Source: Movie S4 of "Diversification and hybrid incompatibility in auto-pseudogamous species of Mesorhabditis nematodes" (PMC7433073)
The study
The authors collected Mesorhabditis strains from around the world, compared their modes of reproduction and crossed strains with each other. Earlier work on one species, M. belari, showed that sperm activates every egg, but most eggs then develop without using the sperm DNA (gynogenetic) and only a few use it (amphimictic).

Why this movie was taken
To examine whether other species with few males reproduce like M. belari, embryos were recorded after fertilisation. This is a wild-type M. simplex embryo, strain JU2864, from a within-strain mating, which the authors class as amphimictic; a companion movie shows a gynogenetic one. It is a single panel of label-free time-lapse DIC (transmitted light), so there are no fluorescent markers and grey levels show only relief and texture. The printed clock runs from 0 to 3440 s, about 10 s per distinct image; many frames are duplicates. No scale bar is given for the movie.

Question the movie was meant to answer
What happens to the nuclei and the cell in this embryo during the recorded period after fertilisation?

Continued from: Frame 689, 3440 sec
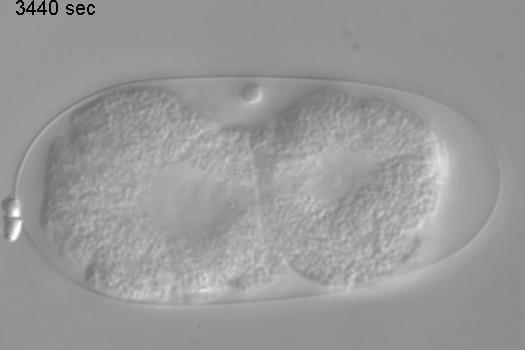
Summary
In this fertilised egg, a contractile actomyosin cortex shapes the cell while, probably, microtubules move the nuclei and build the spindle. At 0 s one pronucleus lies at a pole. A second, suspected near mid-cell, is sharply outlined at 920 to 940 s. The cell polarises: the pole near the pronuclei smooths while the opposite, presumed anterior, pole ruffles. By 1510 s the mid-cell pronucleus has migrated toward its partner, and they touch by 1560 s. A deep pseudocleavage furrow nearly isolates an anterior cap, which is reabsorbed by about 2310 s. The apposed pair stacks along the viewing axis and moves toward mid-cell. From 1970 to 2170 s its presumed aster axis rotates from about 57 degrees to less than 10 degrees off the long axis.

The nuclear outline dissolves around 2160 s, and a lengthwise spindle forms near mid-cell. Anterior bulges come and go without dividing the cell. The spindle zone lengthens from about 2620 s, opposed furrows cut across it by 2700 s, and a membrane spans the cell by 2870 s. Nuclear regions re-form in both daughters. The embryo ends at 3440 s with two cells, the posterior one smaller.

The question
Two pronuclei form, meet and enter one mitosis, and the cell divides unequally in two. The movie answers the question well for the nuclei and the cell, but not for the DNA. Frames at 920 to 1510 s show two pronuclei, the mid-cell one slightly larger; 1560 to 1650 s show them apposed; 1680 to 1970 s show them stacked, with changes of focus bringing each into view; 1970 to 2170 s show rotation; 2160 to 2700 s show envelope loss, spindle and furrowing; 3150 to 3440 s show two cells. The gynogenetic M. simplex movie shows only one pronucleus making the journey, so the second one is what marks this embryo as amphimictic, in agreement with the authors' class.

Chromosomes are never resolved, so equal use of both genomes is inferred. The mid-cell pronucleus is probably maternal, because the lone pronucleus of the gynogenetic embryo starts and travels in the same way, but no label proves it.

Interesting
1. The pseudocleavage furrow keeps tightening after the pronuclei meet (1560 to about 1740 s), and the cap lasts until after envelope breakdown. In C. elegans the furrow relaxes as the pronuclei meet (PMC2323969). The gynogenetic M. simplex embryo also keeps a pinched cap until its spindle has begun to form, and the M. belari embryos form deep caps too. Late relaxation is therefore not caused by the sperm pronucleus, and may be usual in these worms, though there are only a few embryos. Imaging labelled myosin through this stage would test the cause.

2. The anterior cortex bulges and retracts repeatedly during mitosis, peaking near 2360, 2440 and 2530 s, so about 80 to 90 s apart. This could reflect pulsed actomyosin or weak membrane attachment. The bulges are certain; three cycles in one embryo do not establish a rhythm. The gynogenetic embryo bulges at this stage as well. Myosin imaging and mild inhibition would help, as would varying slide compression, since mounting pressure could contribute.

3. One sharp-edged clear body stays in the shell gap to the end and is probably a polar body. A neighbour seen near 2660 to 2730 s sinks back into the cortex and was probably a bleb. A small body on the opposite flank, seen repeatedly at the same place between about 2400 and 3410 s, is a better candidate for a second polar body. The count matters because in M. belari gynogenetic eggs skip one meiotic division and make one polar body, whereas amphimictic eggs undergo regular meiosis (PMC10456839). My confidence in two polar bodies is low. DNA staining in both embryo classes would test it.

